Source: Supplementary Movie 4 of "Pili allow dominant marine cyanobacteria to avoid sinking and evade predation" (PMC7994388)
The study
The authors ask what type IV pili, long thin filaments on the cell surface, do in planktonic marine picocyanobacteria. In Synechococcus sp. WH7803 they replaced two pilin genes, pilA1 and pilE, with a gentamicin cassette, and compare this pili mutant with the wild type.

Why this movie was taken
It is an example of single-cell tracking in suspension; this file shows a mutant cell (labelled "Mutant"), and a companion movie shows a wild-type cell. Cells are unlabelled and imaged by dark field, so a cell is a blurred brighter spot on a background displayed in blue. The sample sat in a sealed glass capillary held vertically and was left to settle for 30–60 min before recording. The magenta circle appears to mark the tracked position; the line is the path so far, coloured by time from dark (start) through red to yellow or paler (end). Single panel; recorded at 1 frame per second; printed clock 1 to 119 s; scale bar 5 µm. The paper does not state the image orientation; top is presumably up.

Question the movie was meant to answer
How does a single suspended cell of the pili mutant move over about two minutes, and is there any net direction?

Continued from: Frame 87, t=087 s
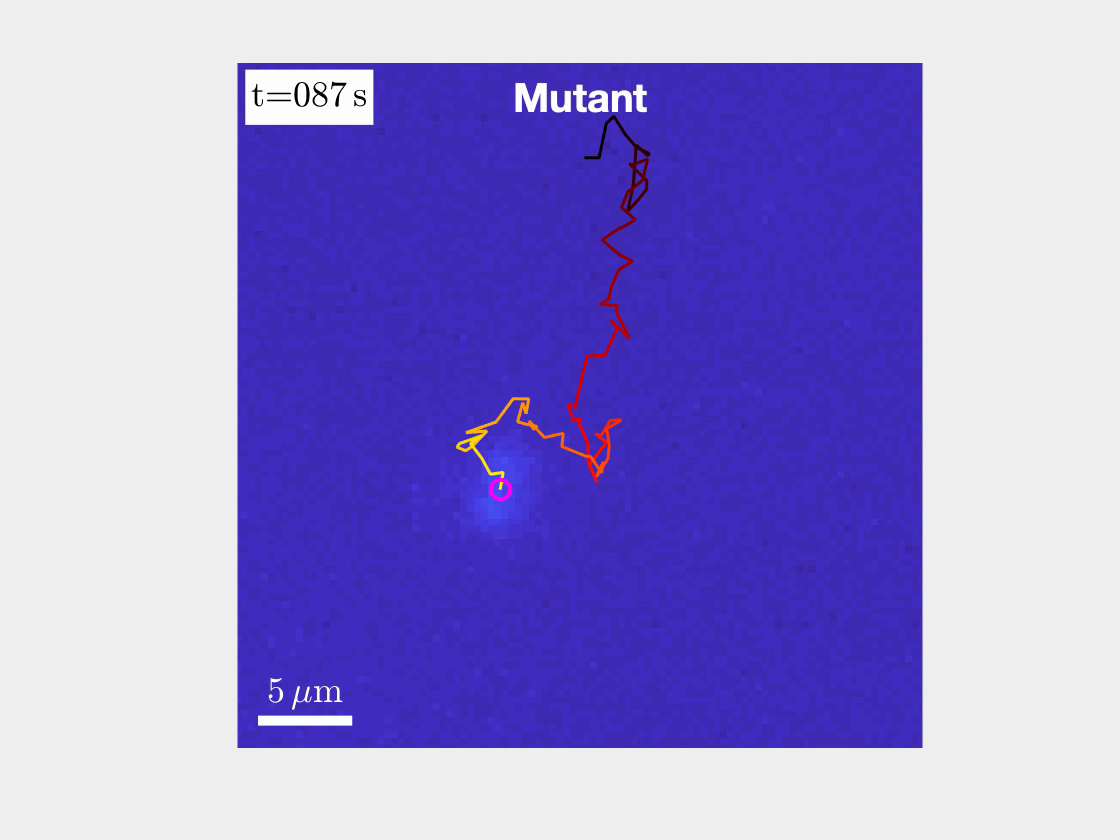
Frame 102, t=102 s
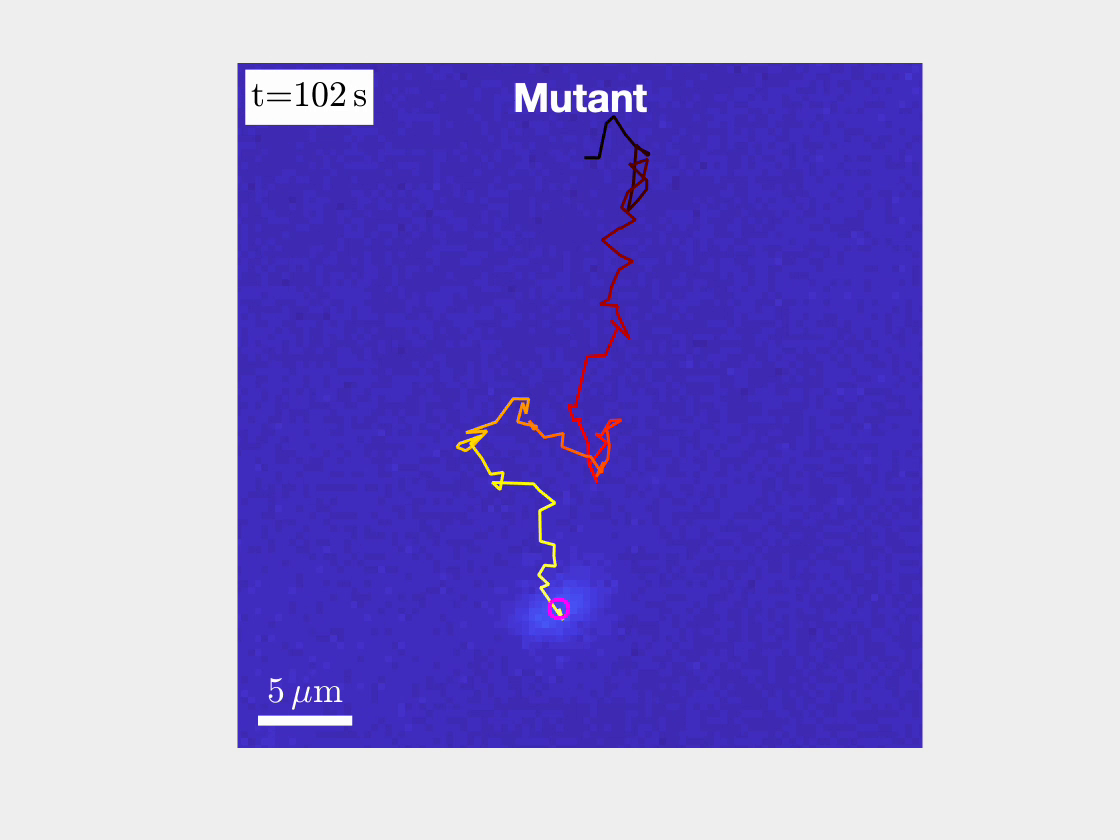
The cell has resumed its descent, so a downward bias again looks more likely than at 73–86 s. In 15 s it loses about 6.3 µm, more than twice the scatter its own steps predict, while moving about 3 µm sideways toward its starting side. Most of that shift comes early, including a jump of roughly 2 µm by 89 s. The cell then falls about 2.4 µm from 92 to 95 s and more slowly afterward, apart from a 1.7 µm drop between 100 and 101 s that it partly regains.

After 101 s the net fall is about 24 µm with 1.4 µm of sideways offset, against about 7 µm of expected scatter per axis. The near-zero average from 46 to 87 s depended heavily on its endpoints: since 46 s it is now about 0.12 µm per second, and overall about 0.24. The overall rate is close to the mean fall of suspended mutants in the companion movie, so sinking is a sufficient explanation, though flow is not excluded.

The halo turns from upright to oblique, becomes compact and bright at 95–98 s, then separates into two tilted lobes, consistent with continued tumbling of a dividing cell or pair.

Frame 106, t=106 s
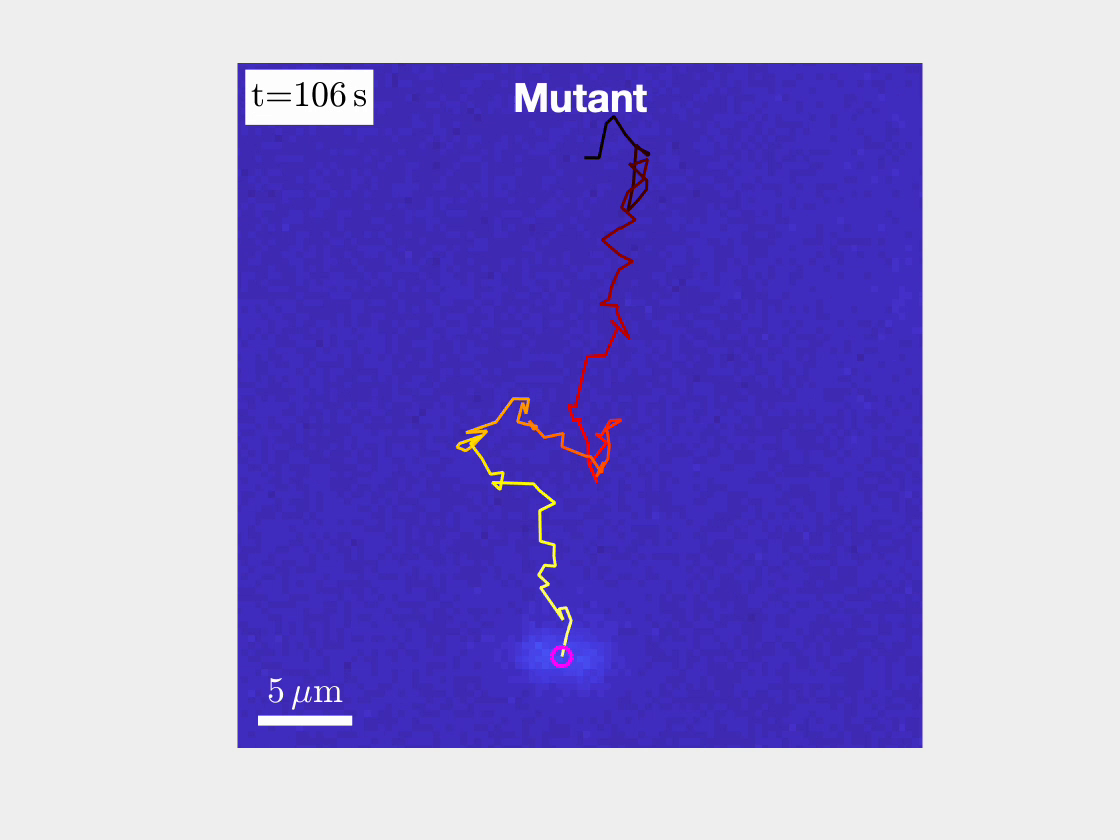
The cell keeps losing height, and a downward bias beneath its thermal wandering now has its strongest support so far. After shifting about 0.4 µm sideways with little vertical change, it descends roughly 0.7, 0.8 and 1.2 µm in successive seconds. No single step is exceptional for diffusion, and its whole scattered-light halo moves down too, so this is not just a shift of the tracked centre.

After 105 s the net fall is about 26.5 µm with 1.2 µm of sideways offset, against about 7 µm of scatter per axis predicted from its own steps. The average is 0.25 µm per second, with diffusion leaving an uncertainty of about 0.07, and it agrees with the 0.28 averaged by other suspended mutants. A steady drift near that rate could accommodate the 46–86 s stall as an uncommon run of upward kicks. Flow could still contribute.

The elongated halo turns from oblique to nearly sideways, consistent with the presumed dividing cell or pair continuing to tumble.

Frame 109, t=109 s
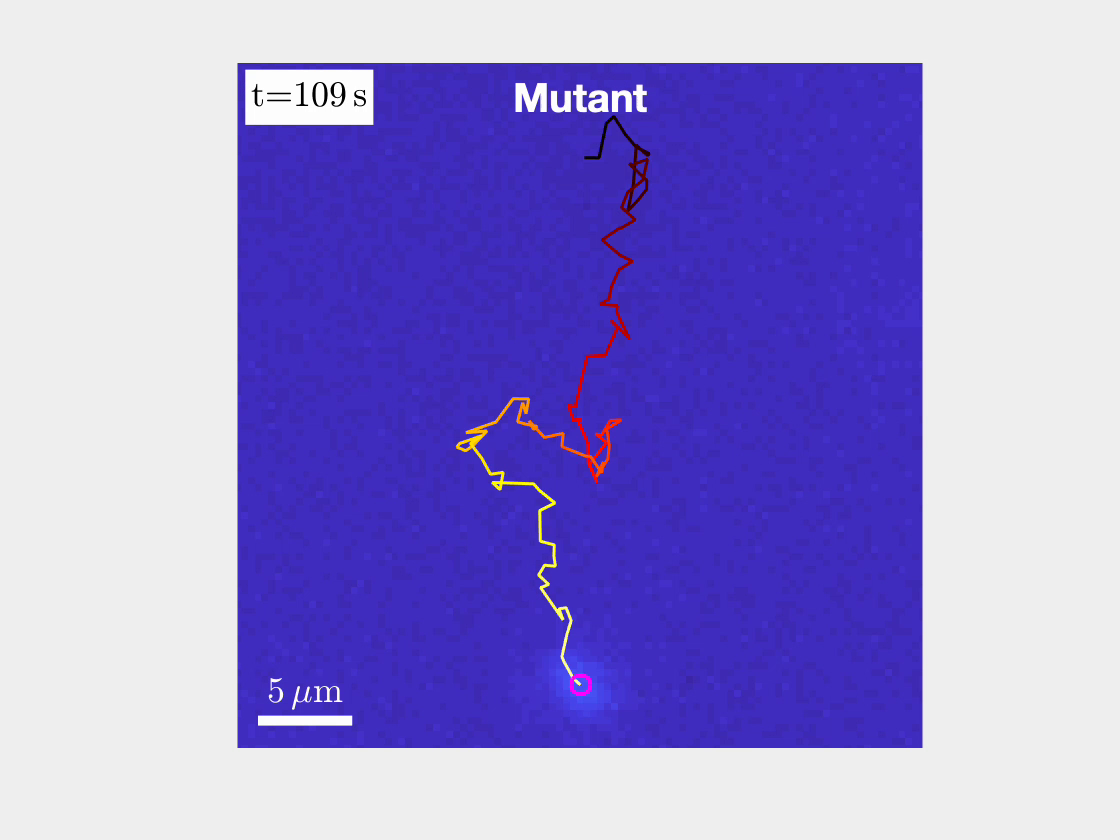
The cell loses a little more height, at a pace that fits a downward bias beneath thermal wandering. It barely moves in the first second, falls about 1 µm in the next while shifting 0.5 µm sideways, then moves only about 0.3 µm along each axis. None of these steps exceeds an ordinary thermal kick.

After 108 s the net fall is about 28 µm, nearly four times the 7.3 µm of scatter its own steps predict, and the cell lies almost directly below its start. Its sideways range of about 10 µm is what diffusion alone would allow, so only the vertical motion stands out. Sinking is the likely main cause, since other suspended mutants fall at a similar average rate in the companion movie while wild-type cells do not; flow in this capillary cannot be measured from one cell.

The two lobes turn from nearly sideways to nearly upright in about 2 s, then tilt back and draw together, consistent with rotational diffusion of the presumed dividing cell or pair.

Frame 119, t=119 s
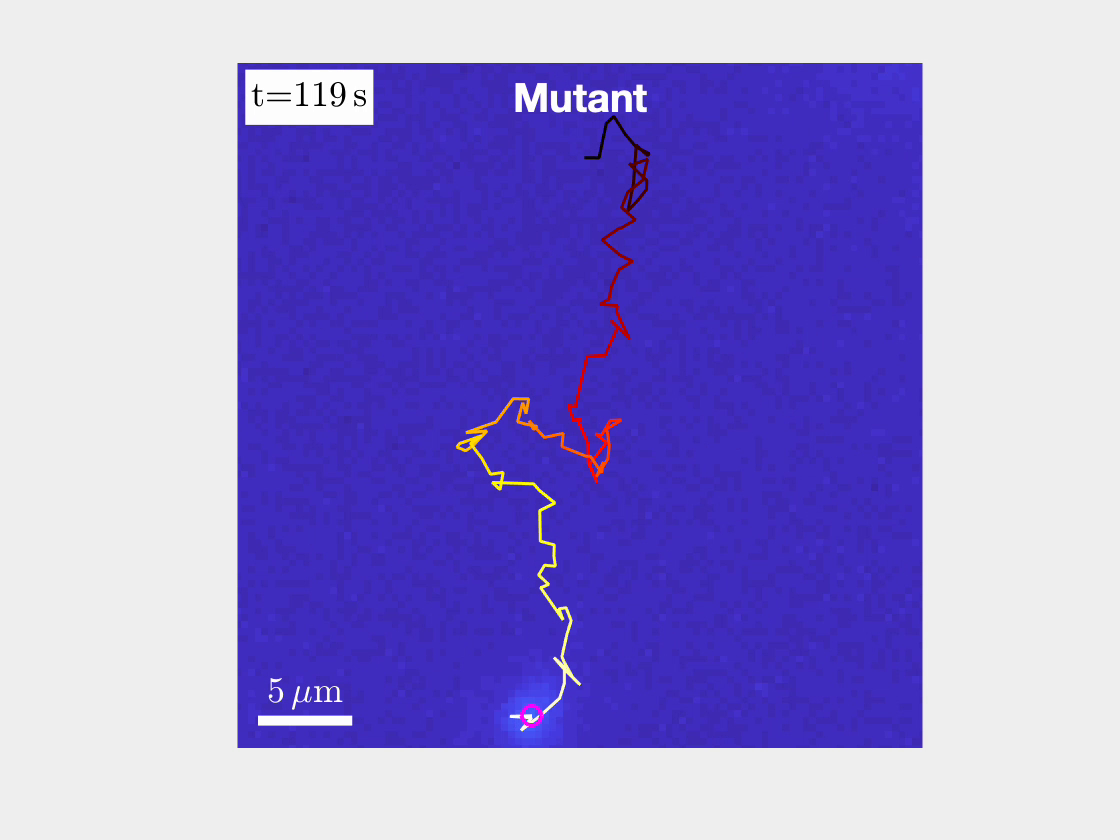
The cell ends the movie lower than before, with thermal kicks still scattering it around a probable downward bias. It first rises about 1.4 µm by 111 s, then falls about 3.8 µm by 116 s while shifting roughly 2 µm sideways, rebounds 0.7 µm, and finishes with a sideways step out and back. The field edge clips its halo from 116 s, so these last positions are less certain.

Over 118 s the net fall is about 30 µm, nearly four times the 8 µm of scatter predicted from its own steps, with only 3 µm of sideways offset. The average is 0.25 µm per second, give or take 0.07, close to the 0.28 averaged by other suspended mutants; the tracked wild-type cell ended only about 0.5 µm lower in 105 s. A lone 1 µm cell should sink tenfold more slowly, but this body diffuses like one 1.5–2 µm across, and if dense enough that size could sink at 0.1–0.25. The reversals fit passive motion: swimming Synechococcus strains travel 15–25 µm per second (PMC3342319), while this cell never moves more than about 2 µm in a second. Sinking is thus the likely cause, but this one track cannot exclude flow or show how losing pili would cause it.

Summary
A Synechococcus cell about 1 µm across lives where viscosity dominates: water molecules jostle it into a random walk, and any excess density adds slow sinking. Long pili are thought to add drag with little mass (PMC12288463), but this mutant lacks pilA1 and pilE, and pili would not be resolved here anyway. The cell wandered near its starting height until about 17 s, then lost height in steps, lying about 8 µm down by 30 s and 17 µm by 46 s. It then stalled: from 46 to 86 s it rose, moved several micrometres sideways and came back to nearly the same height. From 86 to 119 s it descended another 13 µm, ending about 30 µm below and 3 µm to one side of its start. The average fall was 0.25 µm per second, give or take 0.07. Frequent reversals fit passive motion, with no sign of swimming: no one-second step much exceeded 2 µm, against 15–25 µm per second in strains that swim (PMC3342319). Its halo repeatedly lengthened, turned over a few seconds and became compact and bright, probably because an elongated or dividing cell, or an attached pair, was tumbling.

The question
Largely answered for this cell. It moves in irregular steps with a net downward direction, assuming top is up. The drop between 1 and 119 s is nearly four times the 8 µm of scatter its own steps predict, while the sideways offset is well within it. The 30 and 59 s frames show the early descent, 59 and 86 s show equal height despite 5 µm of sideways motion, and 119 s shows the renewed fall. The companion movies put it in context: about 110 suspended mutants followed for at least 40 s fell at 0.28 µm per second on average, nearly all downward, whereas wild-type cells averaged about zero, and the tracked wild-type cell ended only 0.5 µm lower in 105 s. Sinking is therefore the likely cause. Flow in this capillary is not excluded, and one mutant strain cannot show that missing drag, rather than a change in cell length, clumping or density, makes the cells fall.

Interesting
First, the elongated, sometimes two-lobed halo turns over seconds (oblique at 59 s, upright at 86 s). This could mean a dividing cell or unseparated pair. I am fairly sure it is elongated, since many mutants in the companion movie are visibly rod-like or chained, but less sure it is two cells, since defocus also reshapes the halo. High-resolution imaging with a membrane stain would test it.

Second, the descent is about ten times what I expect for a lone 1 µm cell (0.03 µm per second), yet it matches the other mutants. In their movie longer mutants fall faster (about 0.34 against 0.24 µm per second), which a uniform flow would not produce. This cell's weak diffusion suggests an effective diameter of 1.5–2 µm, which with a high density could nearly account for its speed. Density gradients, sinking speed sorted by cell length, and co-tracked neutrally buoyant beads would separate size, density and flow.

Third, the cell lost no net height for 40 s between two falls. Steady drift with thermal kicks of this size should give such a pause in roughly one track in ten, so chance suffices, but changing flow is possible. Tracking neighbouring cells at the same time would tell: shared pauses would indicate flow.

